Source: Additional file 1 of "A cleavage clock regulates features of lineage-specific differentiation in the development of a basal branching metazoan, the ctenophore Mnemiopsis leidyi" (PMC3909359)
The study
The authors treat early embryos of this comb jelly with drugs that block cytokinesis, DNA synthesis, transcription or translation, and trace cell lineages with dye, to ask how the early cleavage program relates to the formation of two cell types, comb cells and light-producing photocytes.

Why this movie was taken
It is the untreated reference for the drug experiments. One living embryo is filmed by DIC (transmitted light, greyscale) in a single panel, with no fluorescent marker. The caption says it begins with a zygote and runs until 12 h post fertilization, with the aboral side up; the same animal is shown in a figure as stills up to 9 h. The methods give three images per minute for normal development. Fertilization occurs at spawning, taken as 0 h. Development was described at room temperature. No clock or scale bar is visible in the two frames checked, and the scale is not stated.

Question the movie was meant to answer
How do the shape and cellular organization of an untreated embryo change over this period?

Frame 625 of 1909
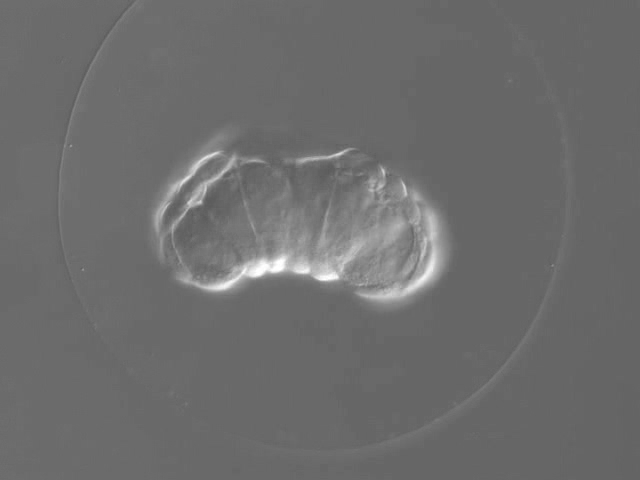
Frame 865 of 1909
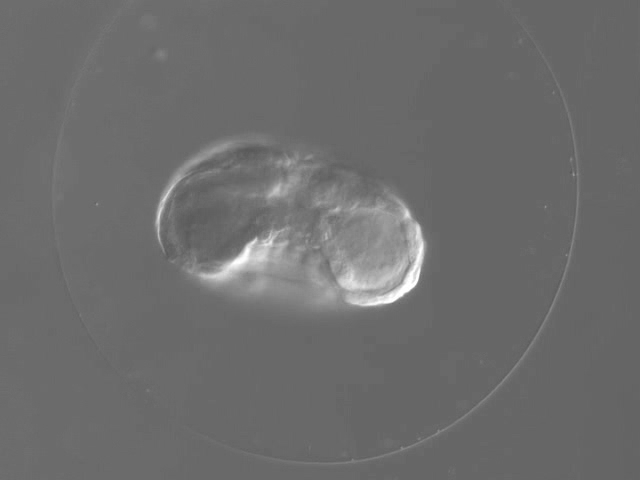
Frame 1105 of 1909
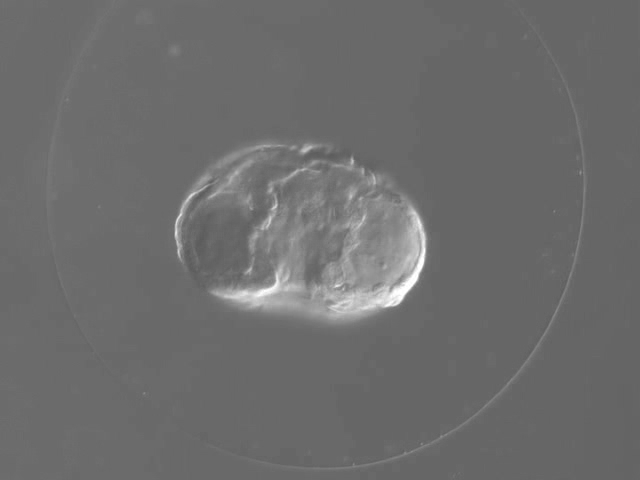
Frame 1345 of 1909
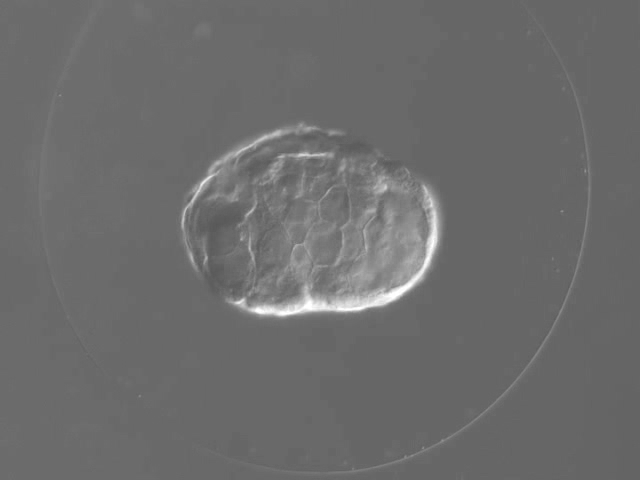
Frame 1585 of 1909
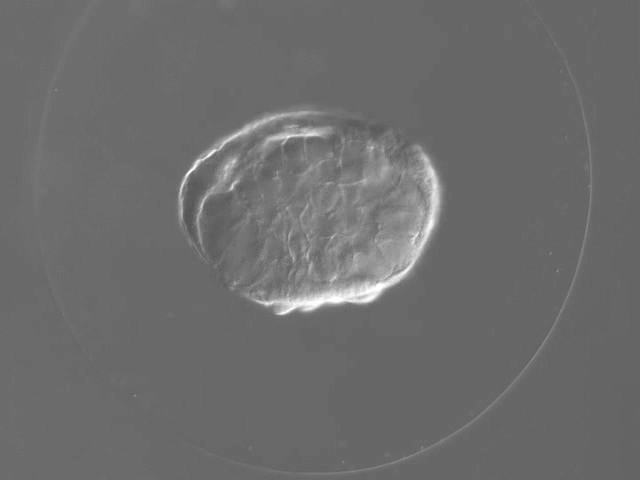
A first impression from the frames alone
One oral lip advances across the concavity and slows as it reaches the notch, as in blastopore closure. Seen: the bright corner at the left edge of the concavity moves steadily toward the midline (927, 982, 1036, 1091). It then slows, and by 1254 it forms a symmetrical notch with the other side. It moves clearly farther than the embryo's left outline over 982-1254, so simple drift does not explain all of it. Inference: this looks like an ectodermal margin closing over the oral opening, with the notch as the meeting point of the lips. My notes treated the ragged edge as a lobe boundary and the notch as possible early pharynx. Closure of the opening would link the two. The right lip is blurred, so one-sided advance may be a viewing effect.

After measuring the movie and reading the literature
Comb jelly mouth opening narrows from both sides
In one comb jelly embryo, both edges of a wide hollow on the underside close toward the middle over roughly an hour and a half and leave a notch that the authors label as the mouth, which is an ordinary part of gastrulation.

What cannot be tested comes first. The film is one embryo in one focal plane without a label, so closure as a ring, the ectodermal identity of the margin and the force behind it are not shown. No other movie opened covers this stage (0 of 2).

In ctenophore gastrulation, small aboral cells spread over large yolky ones and leave an opening at the oral pole. The first reader saw the left edge of the oral hollow move across it and suggested closure. In this embryo that holds, with corrections.

The body drifts and turns about 13 degrees, which exaggerates the left lip and hides the right. I therefore followed both edges in body coordinates, using five alignments and three row bands. In 15 of 15 the left lip moves inward (25-70 px), the right lip moves inward (15-33 px) and the gap shrinks, from 100-132 to 36-51 px. The left lip slows from 1.9 to 0.05 px/min in the lowest band. The inner edge of the left lobe does not follow; it drifts slightly outward. By frames 1241-1277 a notch is visible where the lips meet.

Several measurements limit this. There is no advance before about frame 970, so the movement is not steady from 927. The right lip is blurred and stalls after about frame 1145. The tracker's starting position depends on where tracking begins, and its gap never reaches zero, so contact rests on the visible notch. Apparent body length dips and recovers, and the lobe edge drifts 12-19 px, so some roll or change of optical section is present. Which lip travels farther depends on alignment: the left exceeds the right in 14 of 15, but twofold or more in only 7.

The source paper largely contains the event. The text describes epiboly and the end of gastrulation. Figure 2, from this embryo, shows the lip in L, the narrowed gap in M and labels the notch as mouth in N. Figure 8A draws a wide hollow at mid gastrulation, two sides close together at late gastrulation, and then pharynx invagination. Displacement and speed were not found in the passages read. By the stated frame rate the closure falls somewhat later than the paper's 5-6 hpf, but start age and interval are unverified.

The nearest other paper opened describes epibolic movement of the oral ectoderm and later folding of pharyngeal cells inside the blastopore in this species. What remains new is a lip track from one embryo. I score this as known biology, correctly seen.

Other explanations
1. Drift and in-plane rotation only: about 2%. Contributes about half of the raw left-lip shift, but the gap shrinks in 15 of 15 alignments including one with no change of angle. The earlier statement that the gap is independent of alignment was too strong, since the rows are chosen after alignment; a check is the test.
2. Roll about the oral-aboral axis or focal change: about 8%. For: the view changes over 929-981, apparent body length dips from 292 to 267 px and returns to 279, and the lobe boundary drifts 12-19 px outward, so the optical section is not constant. Against: roll would have to move the lips inward while the lobe edge moves outward, and the notch persists. Not excluded in one plane.
3. One-sided advance: about 4%. Against: right lip moves inward 15-33 px in 15 of 15; it is weakest (15-22 px) when rotation is ignored, and the edge is blurred.
4. Pharynx invagination instead of closure: about 2%. The deep cleft appears later (about 1690-1850 on the supplied sheets), and Figure 8A places pharynx invagination (7 h) after late gastrulation (5 h). Percentages of 1-4 are rough and overlap with partial contributions.

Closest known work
Nearest: PMC7441587 (opened at passages): Mnemiopsis gastrulation 3-7 hpf, oral ectoderm (4 hpf) and aboral ectoderm (5-6 hpf) in epibolic movement, pharyngeal cells folding inside the blastopore by 8-9 hpf. Same process and site; what is left over is only the lip track in one embryo.
PMC3909359 (source, opened): same embryo, staging, mouth label and drawn narrowing; no kinematics.
PMC13391361 (opened at passages): blastopore lip induces pharynx and mouth; Brachyury in ectoderm round the blastopore continues into the pharynx. Same structure, different question.
PMC4021642 (opened at passages): cells around the blastopore at 7 hpf invaginate to form the pharynx.
PMC3169577 (opened at passages): ectodermal expression round the blastoporal opening, same pole later marked as mouth.

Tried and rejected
Raw-row kymographs: the margin rotates through fixed rows. Segmentation thresholds 4 and 6: lose the dark left lobe. Lower-left body-edge traces: noisy. My first claim that the left lip goes about twice as far as the right: not robust to alignment, withdrawn. My first claim that the gap does not depend on alignment: too strong, replaced by the test in a check. Other movies as controls: wrong stage.

